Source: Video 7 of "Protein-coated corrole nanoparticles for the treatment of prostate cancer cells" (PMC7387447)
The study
The authors make nanoparticles with a core of a small lipophilic gallium corrole, called (2)Ga, coated with human serum albumin (HSA). They add them to cultured human prostate cancer cells (DU-145 line) and test whether and how the corrole enters the cells and what it does to them.

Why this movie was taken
It follows the corrole itself in live DU-145 cells, starting immediately after 20 µM (2)Ga/HSA nanoparticles are added to the well. There is one greyscale panel, showing the corrole's own fluorescence (CFP excitation filter, Cy3 emission filter); brighter means more corrole signal, whether in the medium or in cells. The albumin is not labelled and there is no separate marker for membrane, nucleus or other organelles. Widefield fluorescence imaging on an IN Cell Analyzer 2000, ×20 objective. 21 frames over 10 min, about 30 s apart; the printed clock (minutes:seconds) runs from 00:00 to 10:00. No scale bar is given.

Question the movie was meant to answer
Where is the corrole fluorescence relative to the cells after the nanoparticles are added, and does its distribution change over 10 min?

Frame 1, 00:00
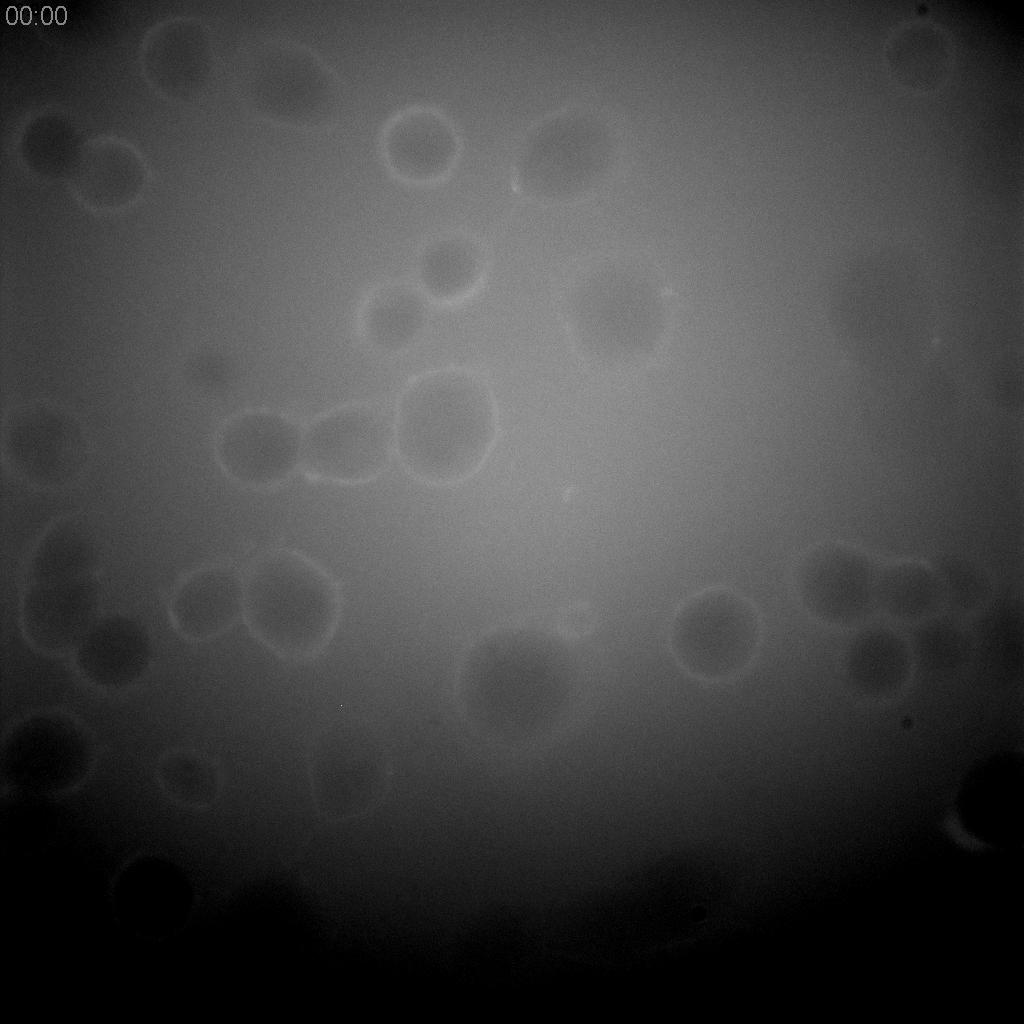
The DU-145 cells are just meeting the corrole, and most of it is still outside them: the medium glows while the cell bodies stand out as darker silhouettes. DU-145 is a prostate carcinoma line that normally grows as attached, spread epithelial cells. Many cells here are rounded, singly or in small clusters, and probably only loosely attached. Others are still spread: several large cells have a broad, thin margin around a dark thick centre, a lower-left cell is angular, and the large cell right of the isolated upper-centre cell sends a thin thread toward the nearby pair.

(2)Ga is lipophilic, and the albumin coat keeps it dispersed in water. It could enter by endocytosis of whole particles, which would probably give puncta, or it could leave the albumin, partition into the plasma membrane and spread to internal membranes, giving a rim and then a more diffuse interior. Emission of a related gallium corrole is strongly quenched inside such particles (PMC6381154), so brightness may favour released corrole. With albumin unlabelled, the movie cannot show whether the coat enters too.

Many cells already carry a thin rim brighter than both their interior and the adjacent medium, suggesting that corrole binds at the surface within moments of addition; an optical edge effect may contribute. The rim alone cannot separate membrane insertion from adsorbed particles. Interiors are not black, but in widefield the medium above and below adds light, so this is not evidence of entry. Because illumination falls off toward the edges, each cell is best judged against its neighbouring medium.

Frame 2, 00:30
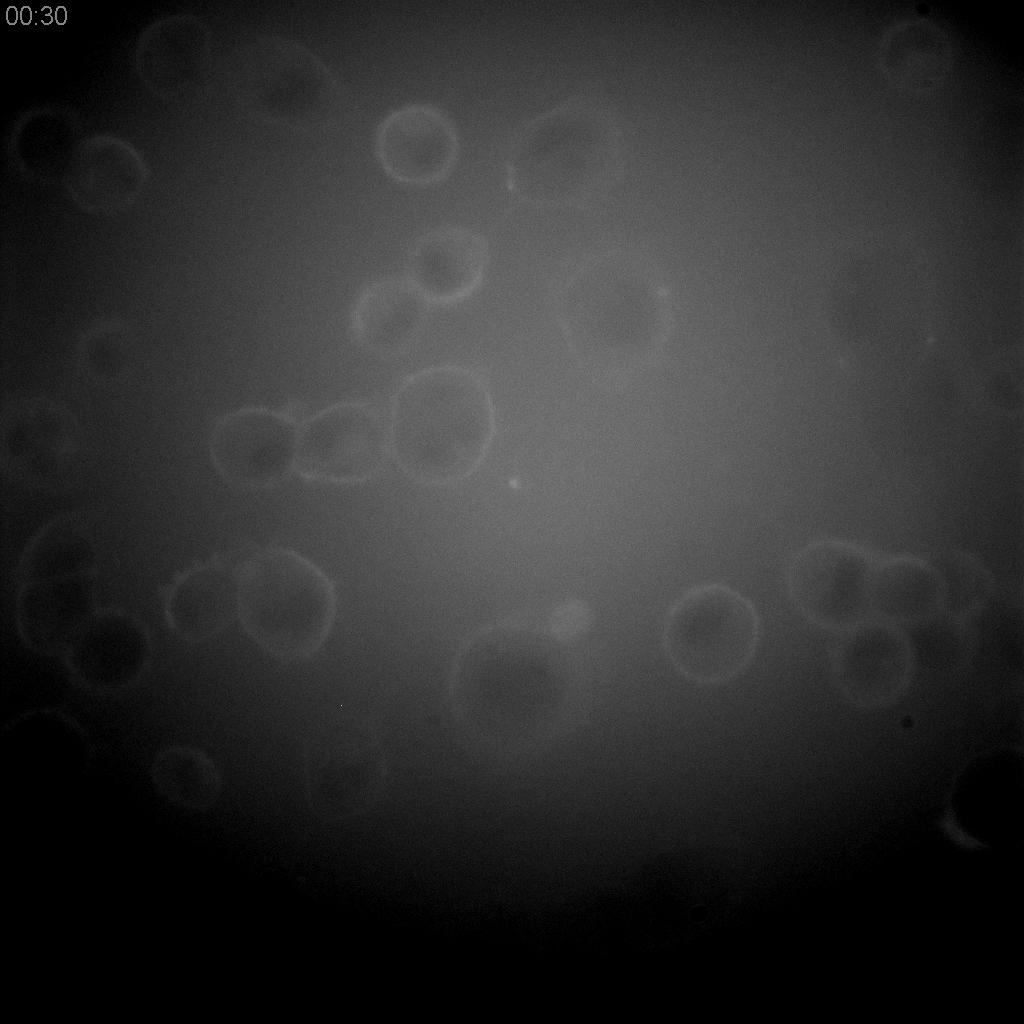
The balance of corrole is starting to shift from the medium toward the cells. The medium has dimmed across the field while most rims persist, so the earliest rims were not just an optical edge effect of bright surroundings. In several cells the interior has also gained on the medium: the isolated round cell in the upper centre is now as bright as or brighter than its surroundings. Some cells in the pairs and clusters show a hazy outer zone around a darker, off-centre core. Corrole may be moving from the plasma membrane into cytoplasmic membranes and sparing the nucleus, although a thinner layer of glowing medium would also make interiors look less dark.

The medium's dimming cannot be assigned to uptake alone, because mixing, bleaching or display scaling could contribute. A small body beside the large lower-central cell went from a faint ring to filled; it may be a bleb or a leaky fragment that loads quickly. One small cell has drifted well away from its earlier place, so at least some cells are unattached.

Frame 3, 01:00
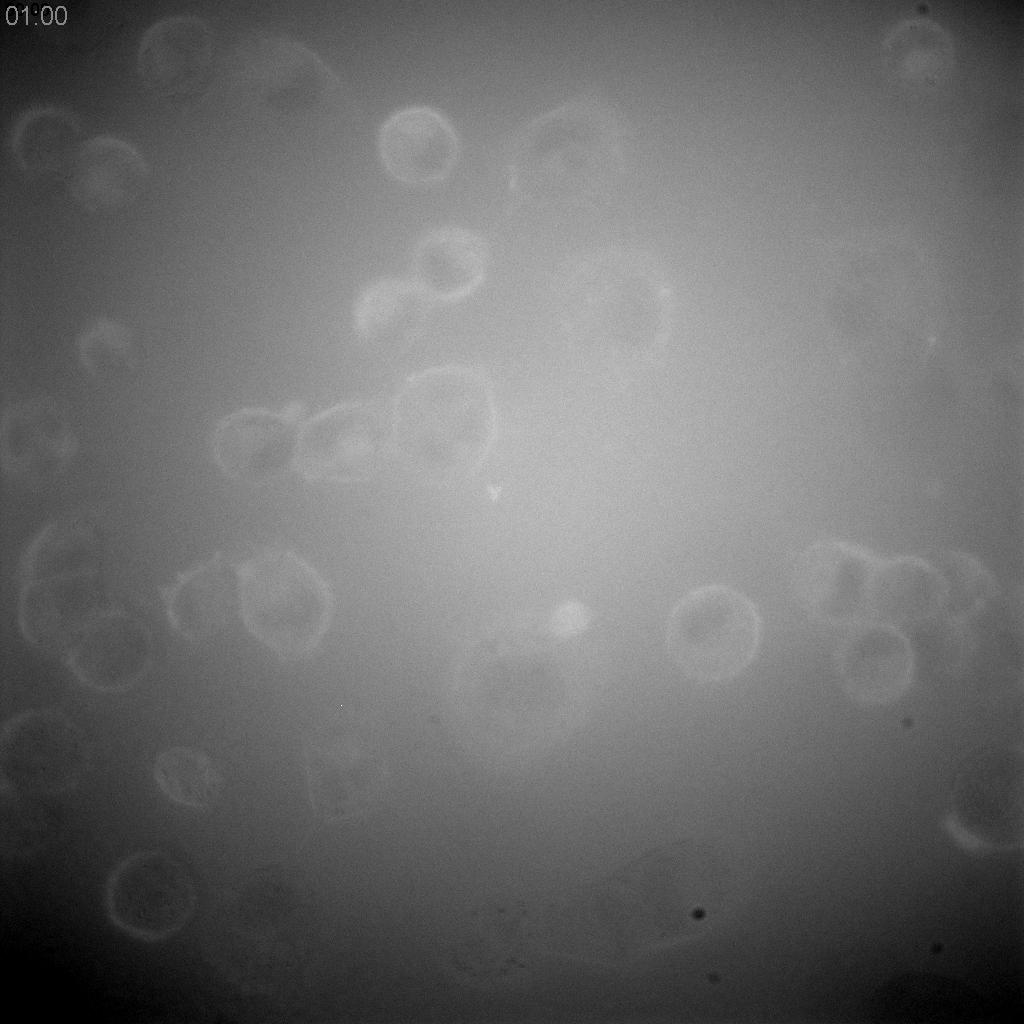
Corrole is probably moving from the cell surface into the cytoplasm, unevenly within and between cells. The isolated round cell in the upper centre now outshines its medium across most of its body, and the lower cell of the nearby pair has gained a broad bright region on one side. The middle cell of the three-cell chain and the small cell at the upper right each show a bright internal patch. Such one-sided haze fits a lipophilic molecule collecting in cytoplasmic membranes beside an excluded nucleus, though endosomes too small to resolve could look similar. Rims persist, so the surface is still loaded, while several large cells remain near or below the medium's brightness.

Medium and cells brightened together across the field, so the earlier dimming was not steady depletion by uptake; mixing or display scaling is likelier, and only within-frame contrast is reliable. The small body beside the large lower-central cell is now among the brightest objects, consistent with a readily permeable bleb or fragment.

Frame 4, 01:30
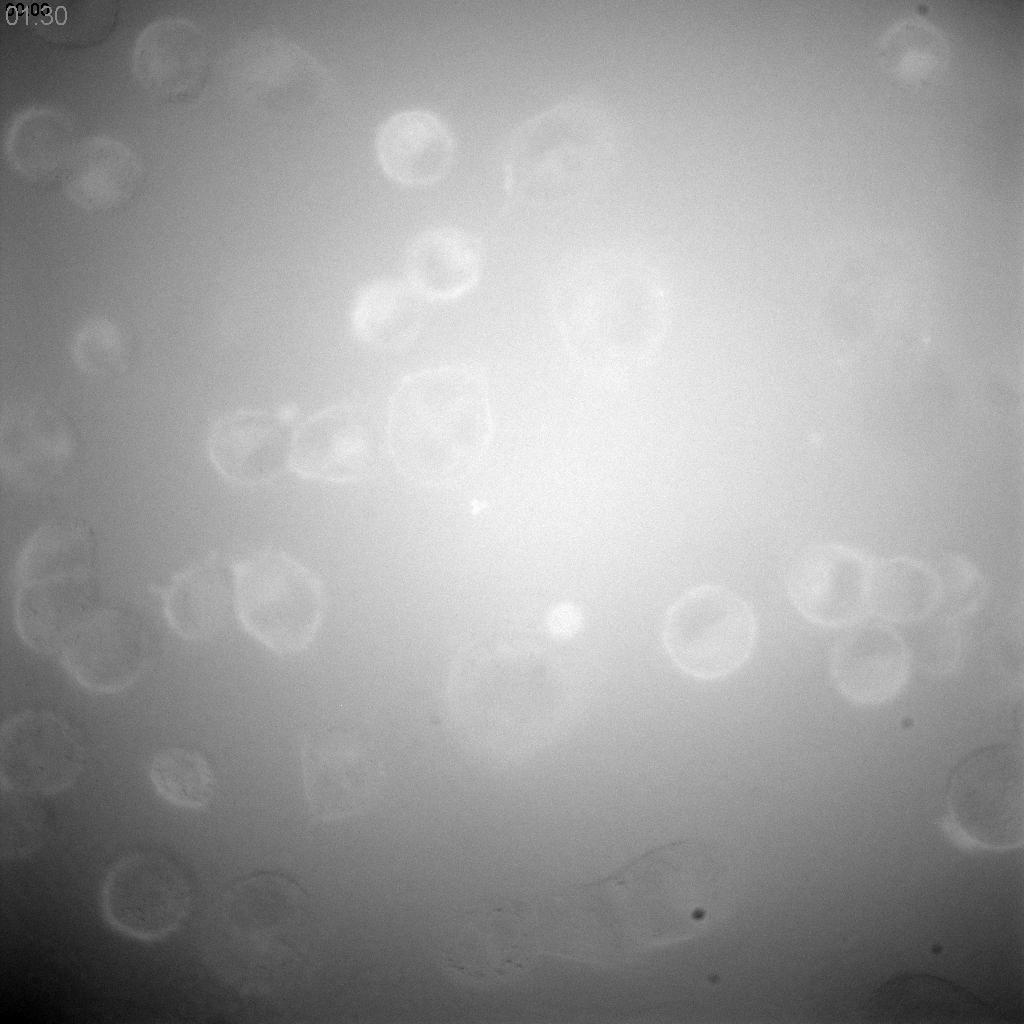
Corrole continues to load the cell interior, and the pattern looks increasingly like cytoplasmic membranes around an excluded nucleus. The isolated upper-centre cell is now filled except for a duller sector. In the nearby pair, the upper cell has a bright crescent curving round a darker core. The left cell of the right-hand cluster has gained a bright patch beside a darker zone, and patches seen at 01:00 persist in the same cells, so they are unlikely to be flicker. No nuclear marker confirms what the dark cores are.

Haze within 90 seconds, without obvious puncta, favours corrole leaving albumin and spreading through lipid; endocytosis in other cells usually takes minutes to fill the interior, but small vesicles could blur together here. Loading remains uneven: several cells near the lower left are still mainly rims.

The medium brightened strongly too, so absolute gains inside cells cannot be read as uptake, and there is no sign that the cells are depleting the supply.

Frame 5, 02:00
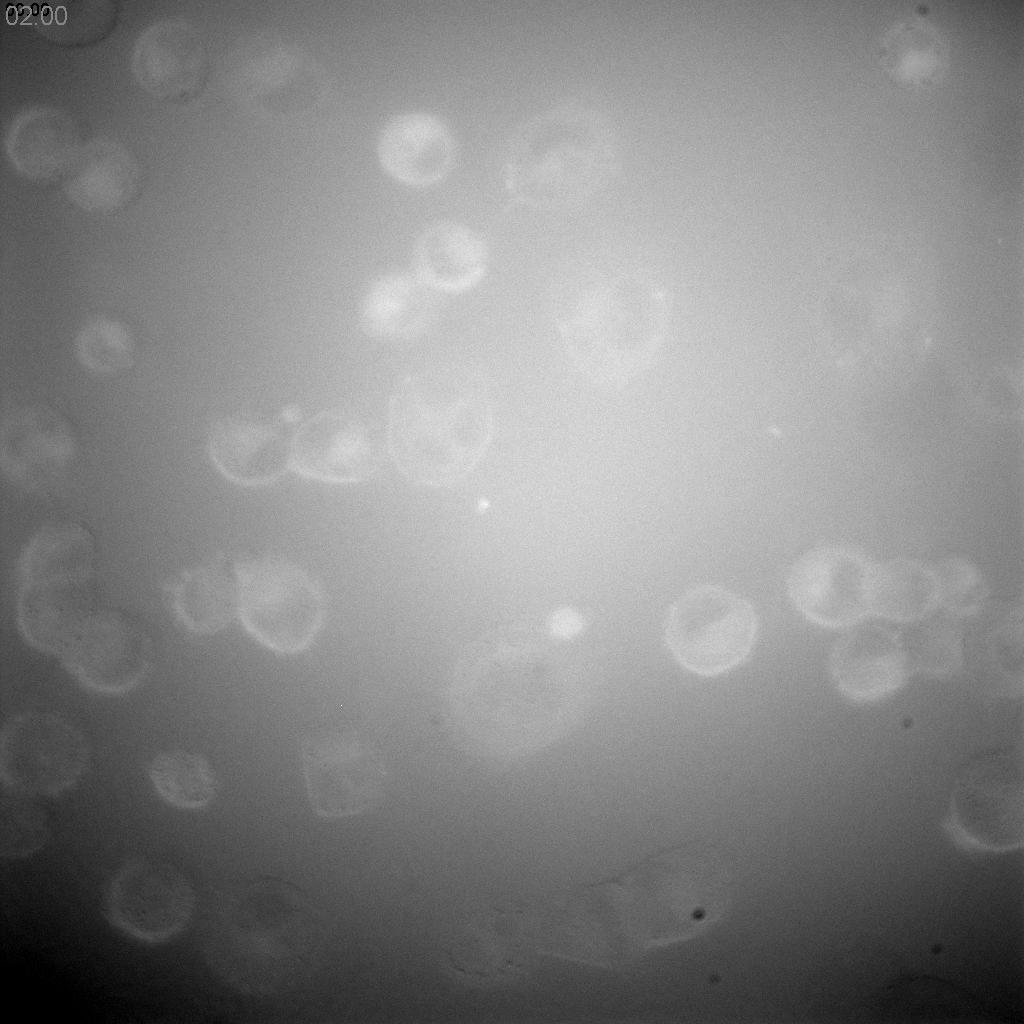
Corrole is now clearly inside more cells, including large ones that lagged behind the small round cells. The large right-hand cell of the three-cell chain has gained a bright internal patch beside a darker zone, and the large cell right of the upper-centre pair now shows a brighter, hazy body. The big lower-central cell has a hazy outer zone around a duller core. In the isolated round cell left of the right-hand cluster, haze fills one side while a dark wedge persists on the other. This recurring layout supports corrole in cytoplasmic membranes with the nucleus probably spared.

The medium has dimmed again after brightening, but only by about an eighth, while the excess of cell over medium has roughly doubled in the large lower-central cell, the last chain cell and the isolated cell beside the cluster. A fainter background can explain only a small part of that, so most of the gain is probably real loading; the reversal in the medium still argues against steady depletion by uptake. Rims persist, and several lower-left cells remain mostly rim-labelled. The upper-centre pair shifted together, suggesting that those cells hold each other more firmly than the substrate. The large cell right of the isolated upper-centre cell has drawn in its margin since the start, so some spread cells seem to be retracting.

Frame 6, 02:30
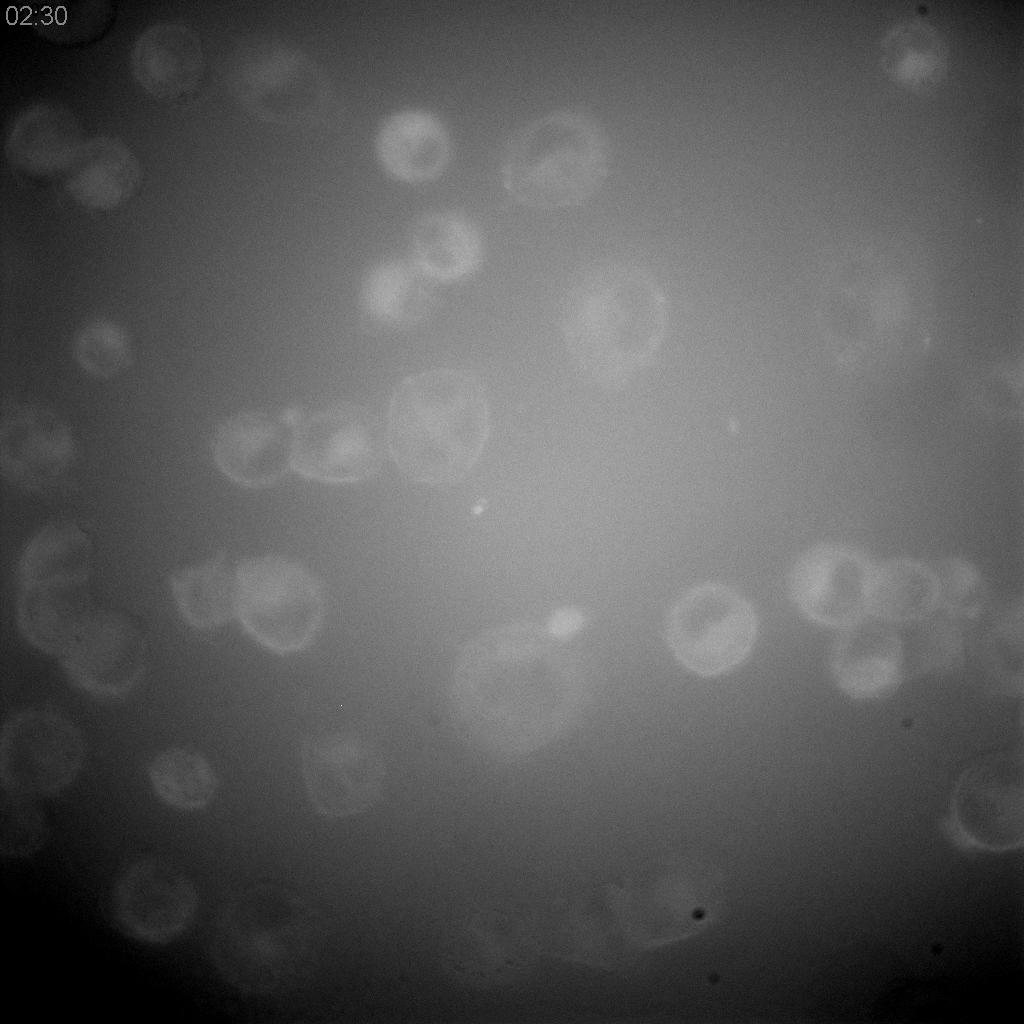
Corrole inside the large cells now shows the same layout as in the small ones, so this looks like a general destination rather than a quirk of a few fast loaders. The large cell right of the isolated upper-centre cell has haze filling its lower part and a darker compartment above. The large cell below it has an off-centre dark oval, and the big lower-central cell has a broad hazy zone around a duller core. Dark compartments seen earlier persist in the same cells, as expected if corrole sits in cytoplasmic membranes and is largely kept out of the nucleus, probably because it binds lipid and protein there.

The medium dimmed strongly again, which flatters the view of the cells, yet the excess of cell over medium grew by roughly 3–7 grey levels in all the cells compared, so loading probably continued. In the loaded cells the rim differs less from the cytoplasm, suggesting that the interior is catching up with the surface, although slight defocus could also soften rims.

Spread cells are also pulling in. The large cell right of the isolated upper-centre cell has lost the thin thread that pointed toward the pair, and its margin has moved inward. Loss of a process and of a spread margin looks like weakening adhesion or contraction, which defocus alone would not produce; the movie does not show whether corrole causes it.

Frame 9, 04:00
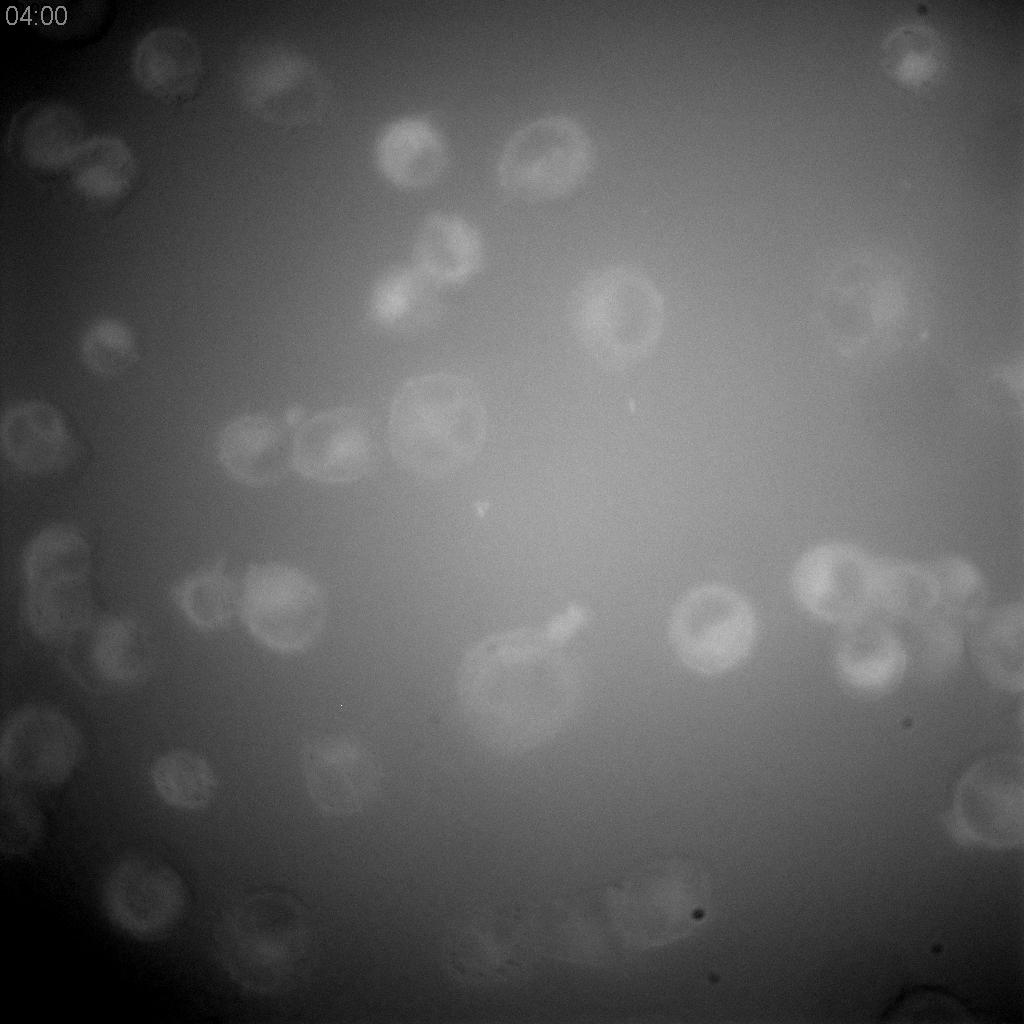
The cytoplasm is still accumulating corrole, and the slower cells are now catching up. The cell at the lower right edge, mainly a bright rim at 02:30, has gained interior haze, as have several lower-left cells, including the lowest of that cluster, which now has a bright patch. In the right-hand cluster, the left and lower cells have gained about a quarter in excess over the medium, while the early-loading isolated upper-centre cell gained nothing more. The medium is about as bright as at 02:30, so this is good evidence of real uptake in the slower cells.

The spread cells have rounded up at the same time. The large cell right of the isolated upper-centre cell and the one below it cover roughly half the area they did at 00:00, and the large lower-central cell about a third less. Contraction or loss of adhesion would do this; rounding also thickens cytoplasm in the light path and so may exaggerate loading in these cells. The small cluster cells changed shape much less. Softer rims could be focus drift or corrole moving inward.

The dark wedge in the isolated cell beside the cluster persists while its cytoplasm stays bright. A freely dissolved small molecule would probably cross nuclear pores within seconds, so corrole is more likely held by cytoplasmic membranes or proteins, if the dark area is the nucleus.

The bright body on the large lower-central cell has lengthened into a lobed chain as that cell shrank, perhaps blebs or a process left behind by the retracting margin; its cause is unclear.

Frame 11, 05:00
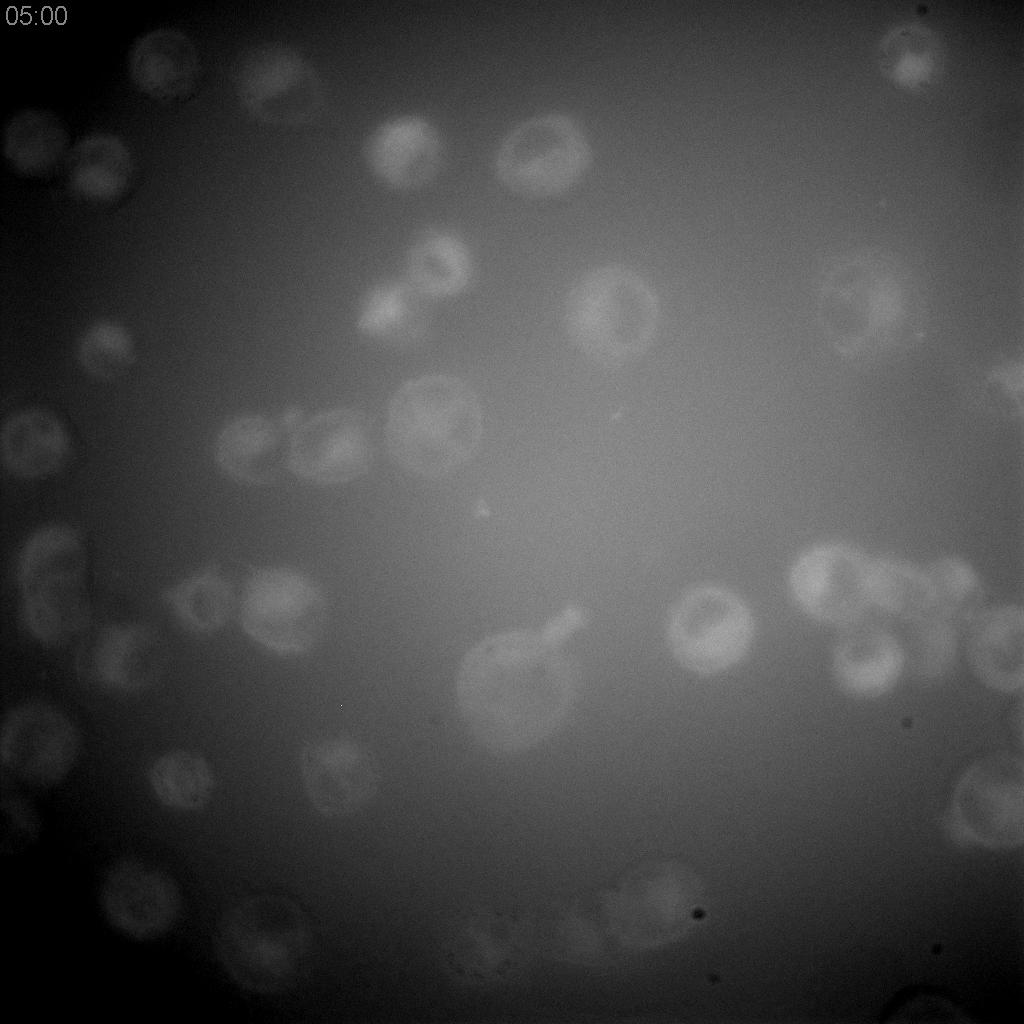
Corrole's layout and amount inside the cells have now largely settled: cytoplasmic haze around a darker compartment persists, with no obvious puncta. Near the field centre the medium is back to its 00:00 brightness, yet cells that were silhouettes then now outshine it, so the reversal from dark to bright is loading and not a change of background. Since 04:00 most cells have gained only slightly over the medium. Cells and medium dimmed together, which is not evidence that cells are losing corrole.

The upper cell of the upper-centre pair now shows its dark core ringed by haze, while the pair shifted together. The cell has probably rolled, turning the same internal layout to a new angle, rather than moved corrole. A core that stays dark as the cell moves fits an excluded organelle, probably the nucleus, better than uneven lighting.

Two upper-left cells that were touching have separated. Both are smaller in outline than at the start, so rounding probably helped pull them apart, along with a slight drift. The large lower-central cell also continues to draw in. The lobed body beside it stays elongated and in place, so it is probably tethered to that cell or stuck to its surface.

